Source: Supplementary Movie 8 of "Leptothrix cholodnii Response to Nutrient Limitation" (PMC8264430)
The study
Leptothrix cholodnii SP-6 is a bacterium that grows as chains of cells wrapped in a self-secreted sheath of extracellular polysaccharide fibrils. The authors remove single nutrients from a defined medium (MSVP) and film how the cells grow in microfluidic chambers.

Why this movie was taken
It is one of a series, each with a different nutrient left out. Here the medium is MSVP-V, made without the vitamin stock. Cells were pre-grown in complete medium, then loaded into the device. Single panel, greyscale transmitted-light view, with no fluorescent marker mentioned for this movie. The square outline is the chamber, about 100 x 100 µm and only about 1.3 µm high, so cells grow in one plane. Temperature 25°C. The printed clock runs from 00:00 to 24:57, read as hours:minutes (the unit is not printed), with about 3 min between distinct frames. The scale bar has no printed value; judged from the chamber width it is about 10 µm.

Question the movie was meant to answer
How do the cells grow and how are they arranged over time when no vitamins are supplied?

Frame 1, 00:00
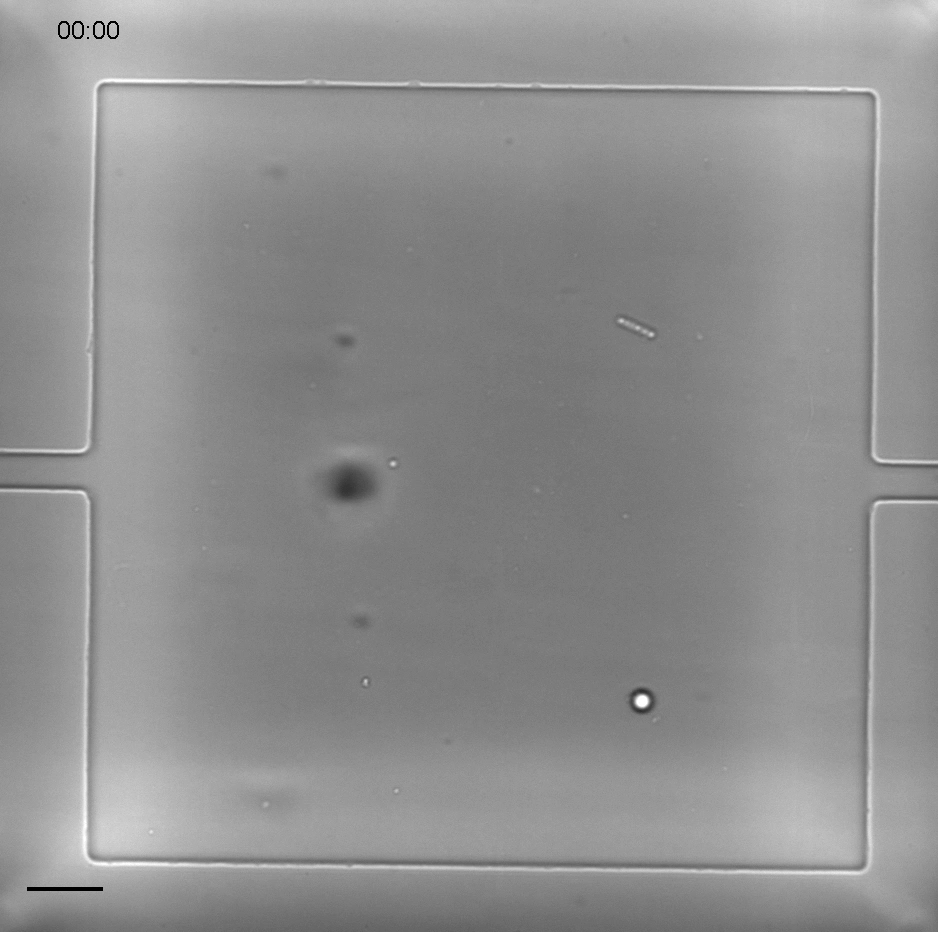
The system is a founder of *Leptothrix cholodnii*, held in a chamber barely taller than a cell is wide, so any descendants must spread in one plane. Normally each rod elongates and divides across its long axis, and the daughters stay end to end because they secrete polysaccharide fibrils that entangle into a shared sheath. Growth therefore yields a filament rather than scattered cells.

Leaving out vitamins tests a particular kind of limitation. Many vitamins become enzyme cofactors, needed in tiny amounts and reused, and related sheathed bacteria are known to depend on some of them, such as B12. Cells pre-grown in complete medium probably carry a reserve that each division dilutes, so growth may continue for a while before slowing. Carbon and energy sources remain available.

At the start, the chamber is almost empty: the one clear bacterium is a straight rod about 5 µm long, either one long cell or a just-divided pair, since no septum is resolved. Bright granules line its interior, probably storage polymer such as polyhydroxybutyrate, which *Leptothrix* is known to accumulate. No sheath is distinguishable, though thin fibrils would give little contrast in transmitted light. The isolated round bodies and specks lack rod shape and cannot be called cells.

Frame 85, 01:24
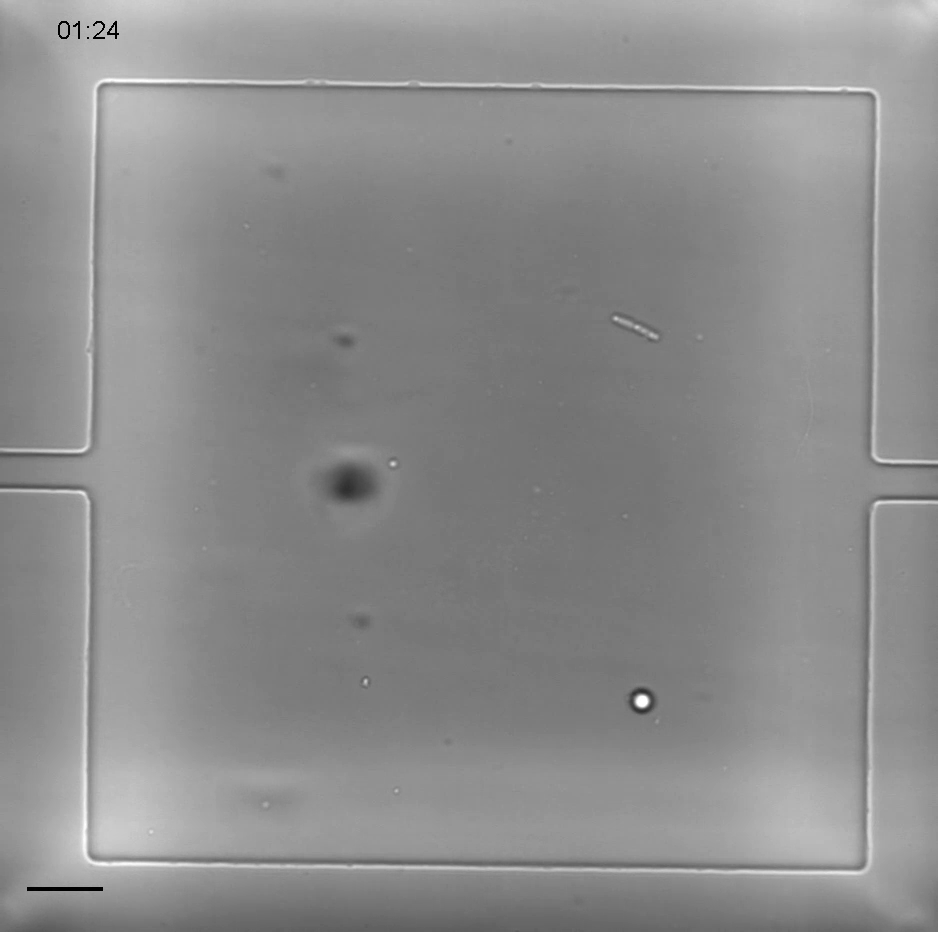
The founder keeps building cell mass without supplied vitamins: it lengthens by roughly a fifth, from about 5.5 to 6.7 µm, while its width stays about the same. Making new wall, membrane and protein requires working cofactor-dependent enzymes, so the cell is probably running on vitamins and cofactors carried over from complete medium. This fits the reserve idea but cannot yet prove it, since traces left in the chamber would do the same.

Both ends move outward by similar amounts while the middle stays put, so elongation is not confined to one pole, and the bacterium is held by adhesion or by the low ceiling. If this pace were exponential, doubling would take about five hours, a rough figure from a change of only a few pixels. The bright granules look less regularly beaded, which could mean storage polymer is shifting or being used, or just a slight focus change. No clear septum or separation appears, and the round bodies do not grow.

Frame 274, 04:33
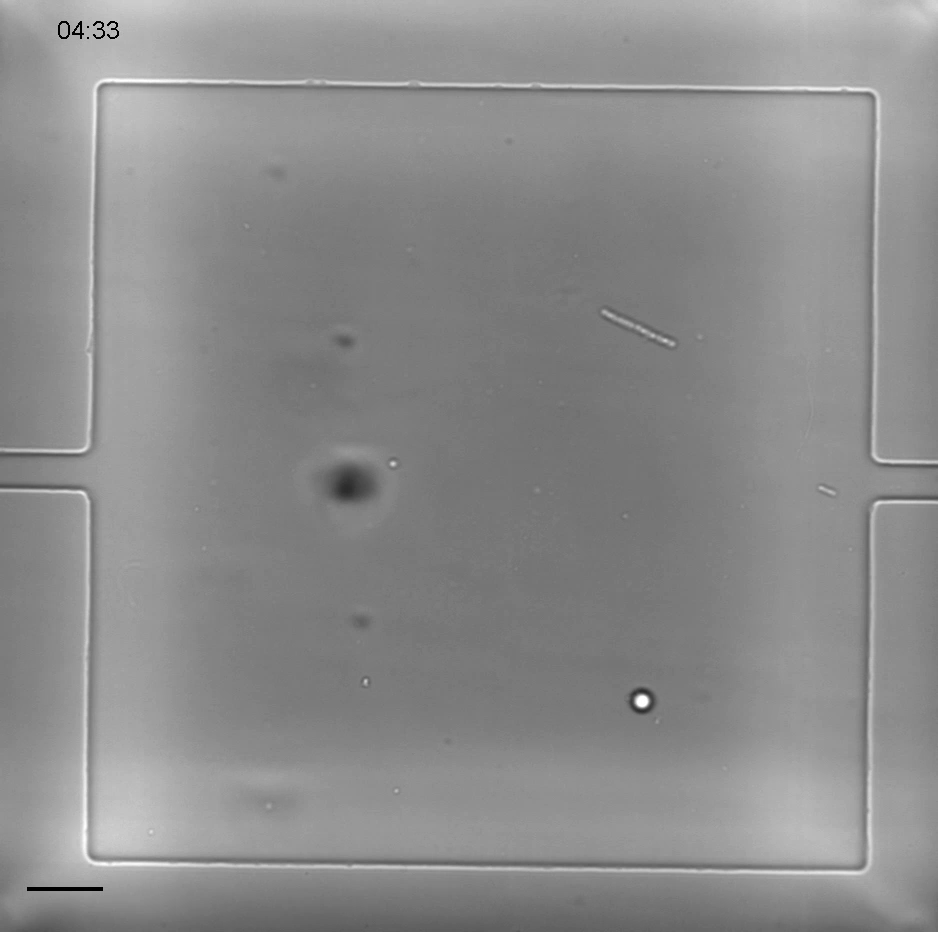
The founder keeps elongating without supplied vitamins, from about 6.6 to 10.5 µm in just over three hours. It lengthens steadily at constant width, with a doubling time near four and a half hours, as in the first interval. Growth has therefore not slowed since the start, but it is not fast: in the companion movie, cells in complete medium speed up after about two hours and double in little more than two. These are separate runs with different founders, so a vitamin shortage that already limits synthesis is possible but not proven; carried-over cofactors or traces could support the slower pace.

Both ends push outward, so growth is spread along the body, as expected if several cells in a row each elongate. At this length it is probably a short chain of about four cells whose daughters have stayed attached, though neither septa nor sheath is resolved. The chain remains straight, meeting no obstacle that would bend it.

A separate rod, about 2.4 µm long, arrives by the channel mouth at 04:12. It swivels through almost 70 degrees within six minutes and then stops turning, as a cell does when it sticks to a surface. It probably entered from the channel, by flow or swimming, since the founder lost no segment. If it is *Leptothrix*, its size suggests a single cell and supports reading the founder as multicellular.

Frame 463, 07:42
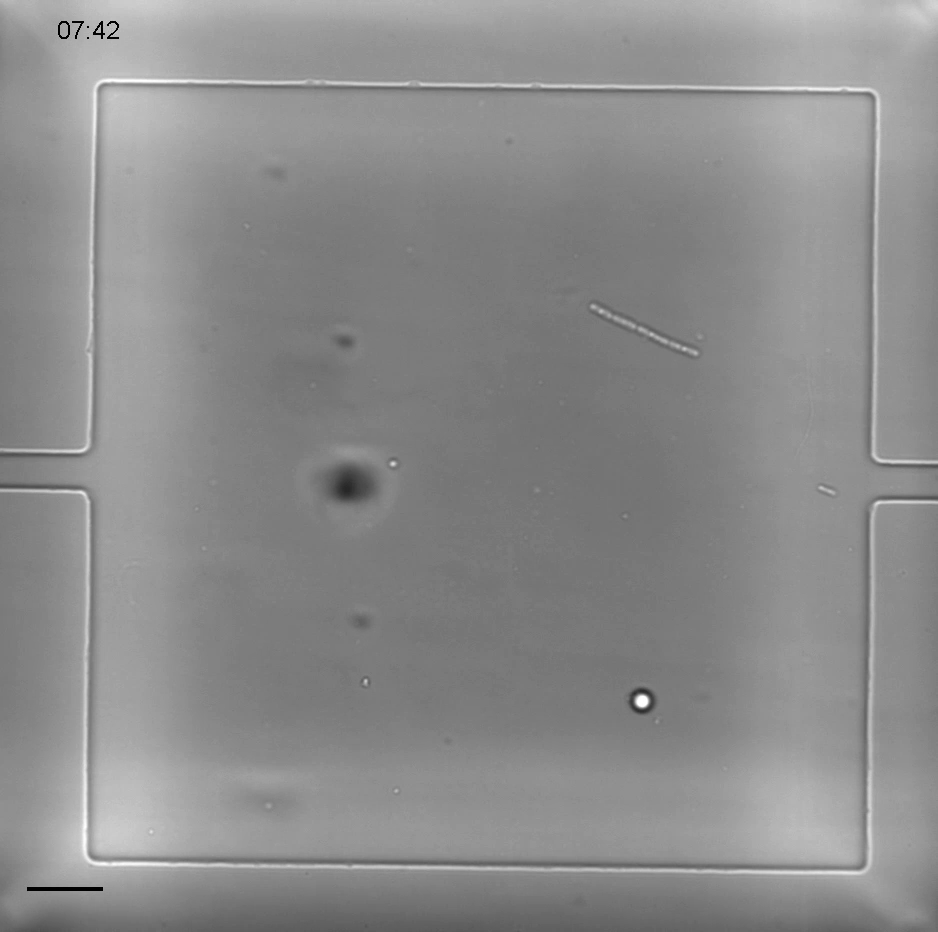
The chain goes on growing without supplied vitamins, from about 10.6 to 15.5 µm in just over three hours, but it is losing pace. The gain is smooth, with no pause, yet doubling now takes between five and a half and six hours instead of four and a half. That drop is larger than the scatter of the length measurement. It fits cofactors being diluted as cells multiply, although other limits would look the same.

The end toward the second rod advances about twice as far as the other. One joint near the middle hardly moves, drifting only about 0.3 µm, so the chain is probably stuck near there. The stretch on the faster side of that joint is longer to begin with, and both stretches lengthen by similar fractions (about 50% and 40%), so the unequal advance needs little difference in growth rate. The body looks more segmented; these steps are probably cell boundaries, making roughly six attached cells, though storage granules could mimic them. The chain keeps its width, sheds no cell and stays almost straight.

The second rod stays fixed at about 2.2 µm, so it is probably adhering to a surface but is dormant, damaged or not *Leptothrix*. Its failure to grow weakens its use as a measure of cell size.

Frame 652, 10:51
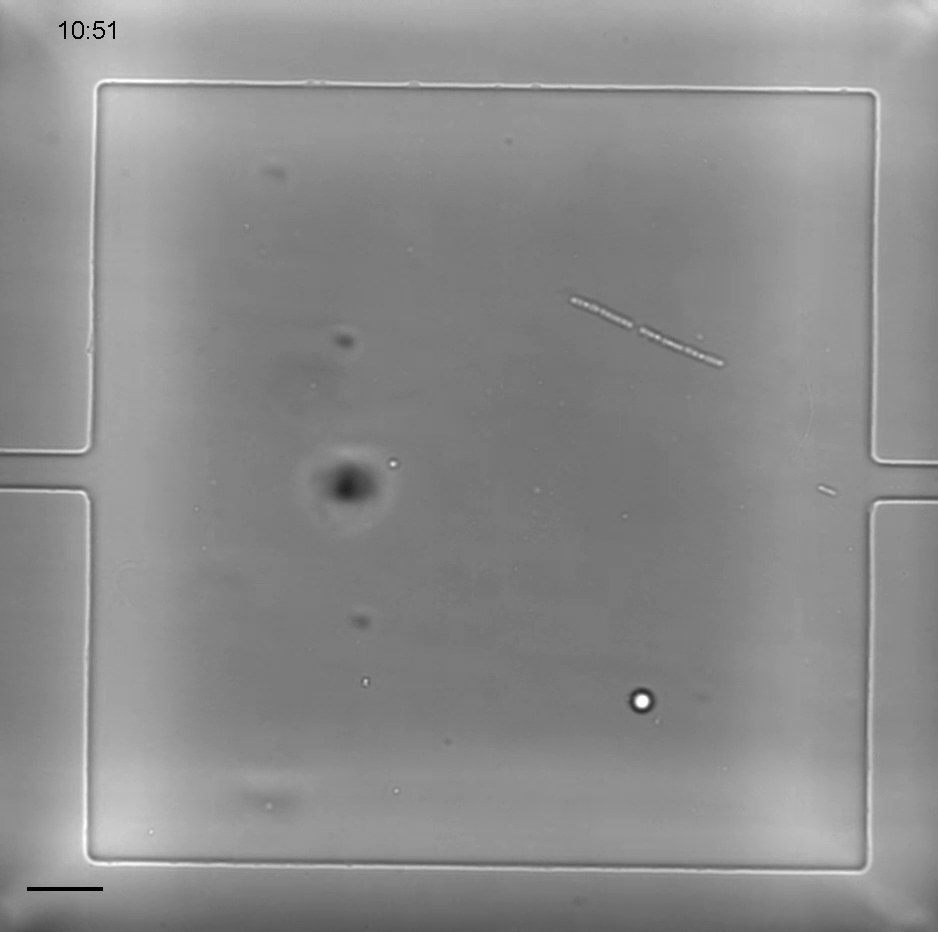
The chain keeps growing without supplied vitamins, but it now splits into two segments that stay in line. The parting is visible by about 09:15 at the near-stationary joint seen earlier. Between about 09:40 and 10:00 the segment away from the second rod slides outward by about half a micrometre while the other segment's inner end holds its place, so the gap reaches about 1 µm by sliding as well as by division; it then changes little. Both halves keep lengthening, from about 6.6 to 8.7 µm and 8.7 to 11.6 µm, so no cell appears lost to lysis. Probably the daughters had finished dividing and their poles came apart while unresolved sheath fibrils, or surface adhesion, kept them aligned.

Total cell length, excluding the gap, rises from about 15.5 to 20.3 µm, a doubling time nearer eight hours. The chain gains length almost steadily instead of accelerating, so its relative growth is still slowing. Diluted cofactors would explain it, though this movie has no vitamin-fed control.

The second rod remains unchanged.

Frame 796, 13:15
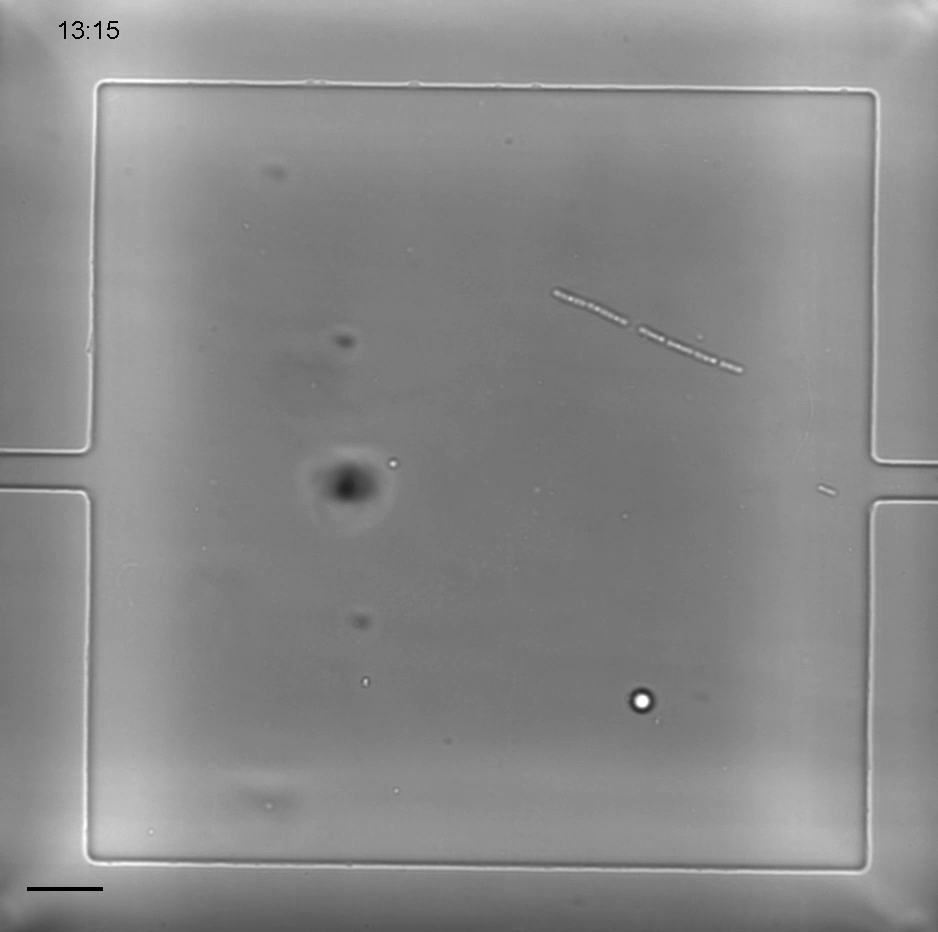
The two segments keep growing without supplied vitamins, but their relative growth is still slowing. Total cell length rises from about 20.3 to between 24 and 25 µm in 2.4 hours, depending on how new breaks are counted, for a doubling time near nine hours. The segment with no break gives the cleanest measure: its doubling time lengthens from about eight to nearly ten hours. In absolute terms the cells still add 1.6 to 1.8 µm per hour, as before, so cofactor supply has not run out, whether from reserves, traces or the cells' own synthesis. Both segments lengthen by roughly similar fractions, so neither lineage is clearly favoured.

The inner end of the segment nearer the second rod stays where it was, so these cells are probably held there by adhesion or sheath. The other segment is not held in the same way: besides growing, it slides outward as a whole, drawing its inner end back by about 0.8 µm and opening the gap to 1.6 to 1.8 µm.

The segment nearer the second rod now shows clearer narrow breaks, probably completed divisions whose daughters remain aligned. The second rod still does not grow.

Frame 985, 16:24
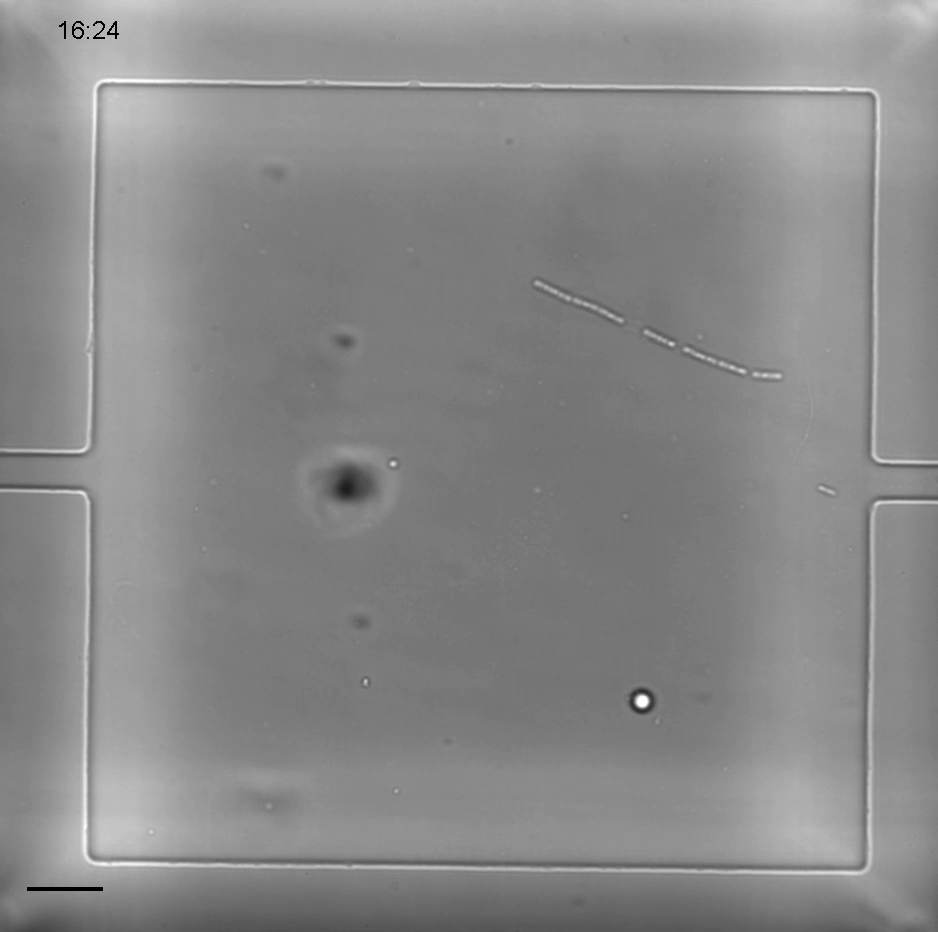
The cells still grow without supplied vitamins, but the filament is now dividing into separate pieces held in a row. The segment nearer the second rod opens at the two narrow breaks noted earlier, giving three pieces of about 4.5, 8.5 and 3.7 µm with roughly 1 µm between them. Daughter poles have probably separated fully, while unseen sheath fibrils or surface adhesion keep the pieces aligned.

Much of the separation comes from sliding. Between about 14:00 and 14:50 the longest piece slips outward by more than a micrometre, widening the oldest gap to about 3 µm. From about 15:15 the three pieces on the other side slip the opposite way within half an hour, even the short inner piece that had held its place. Because the two sides move apart, uniform flow cannot explain it.

The outermost piece turns away from the line of its neighbour, by roughly 15 degrees between about 14:30 and 16:20 and fastest during the slip after 15:15. A flexible sheath could allow that bend at the break, although the bend alone cannot prove one.

Summed cell length rises by about a fifth in just over three hours, implying doubling in roughly 11 hours, so the relative slowing continues while the gain in micrometres per hour does not fall. The second rod does not grow.

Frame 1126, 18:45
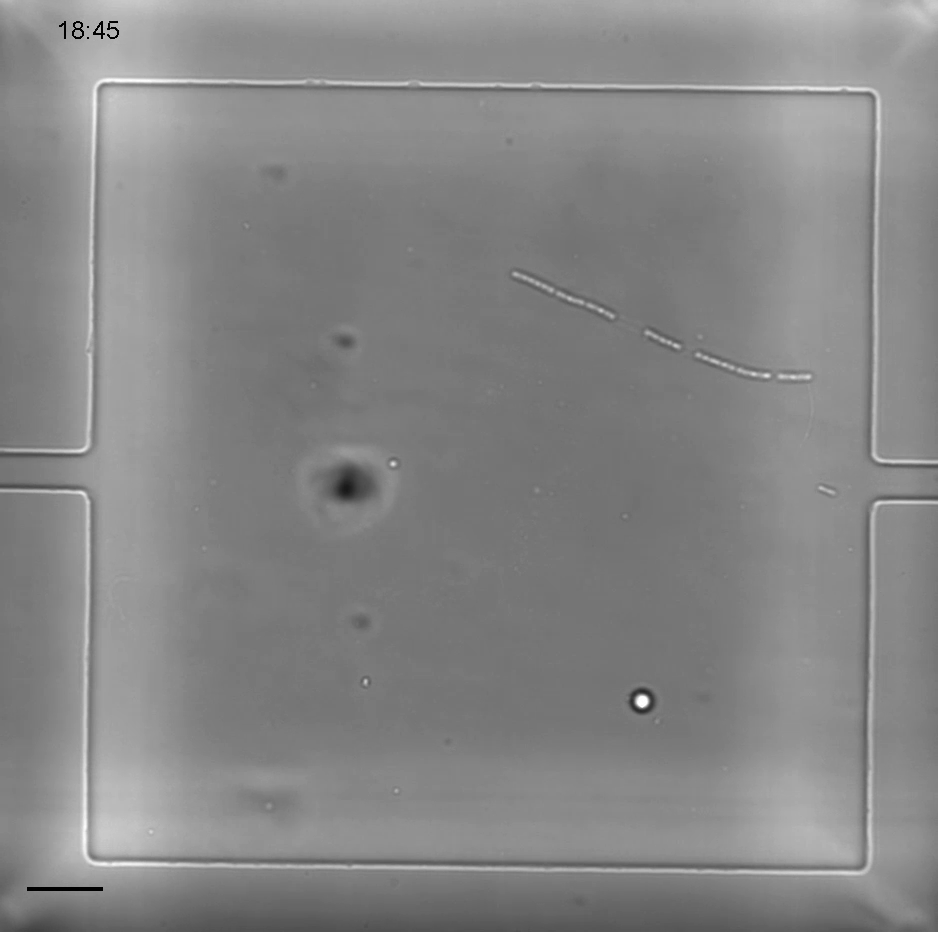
The cells keep growing without supplied vitamins, and the row now seems to slide along a fixed path. The bend that first appeared at the outermost break stays put in the chamber, while that break moves beyond it and the next piece curves through the same spot. This corrects my idea of a bend belonging to the break: the cells are probably following a flexible sheath stuck to the surface, though adhesion of the cells could also guide them. Two very faint parallel lines, about 0.9 µm apart, span the oldest gap. Nothing like them lies ahead of the free pole of the longest piece, so they are more likely the walls of an empty stretch of sheath than optical fringes around the cells.

That gap widens to about 4 µm, mainly through an outward slip of the longest piece after about 17:40, and the next gap widens to nearly 2 µm, while the outermost changes little. All four pieces lengthen, by roughly 12 to 20%.

Total cell length reaches about 34 to 35 µm, doubling in roughly 11 hours, with a gain near 2 µm per hour. Nearly linear growth is what a fixed cofactor pool, shared among more cells, would produce; sheath drag or another shortage remains possible. The second rod does not grow.

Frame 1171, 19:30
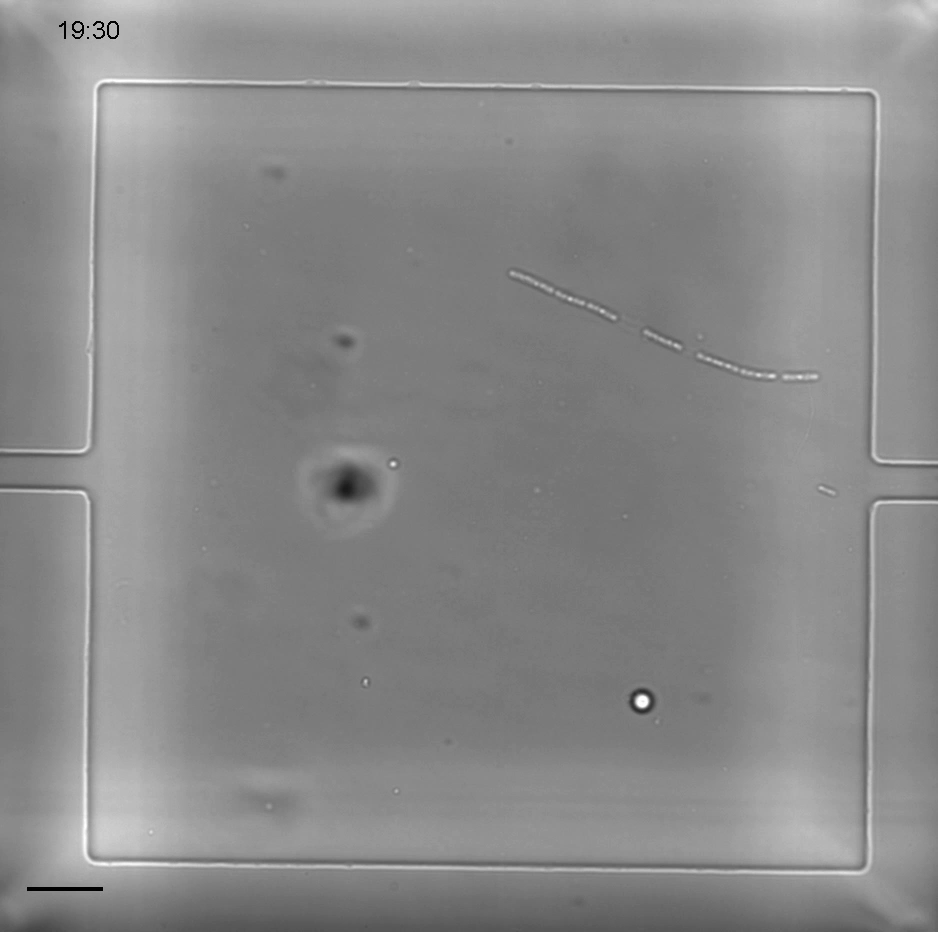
The cells keep growing without supplied vitamins at an unchanged pace, adding about 1.5 µm to the total cell length in 45 minutes. That is again near 2 µm per hour, so the nearly linear growth continues without an abrupt stall. Over so short a time, measurement error is too large to tell whether cofactor dilution is tightening its hold.

The two faint lines across the oldest gap persist, aligned with the flanks of the cells on either side, so they are a real structure. They are probably sheath left behind where daughters moved apart, though only a stain could identify it. That gap stays near 4 µm: the inner pole of the longest piece moves slightly into it, but separated pieces now wobble back and forth along the row by 0.1 to 0.2 µm between frames, so a change this small need not last.

The outermost piece is carried about 1 µm outward while its neighbour follows through the same fixed bend, strengthening the idea of a guided path. The second rod does not grow.

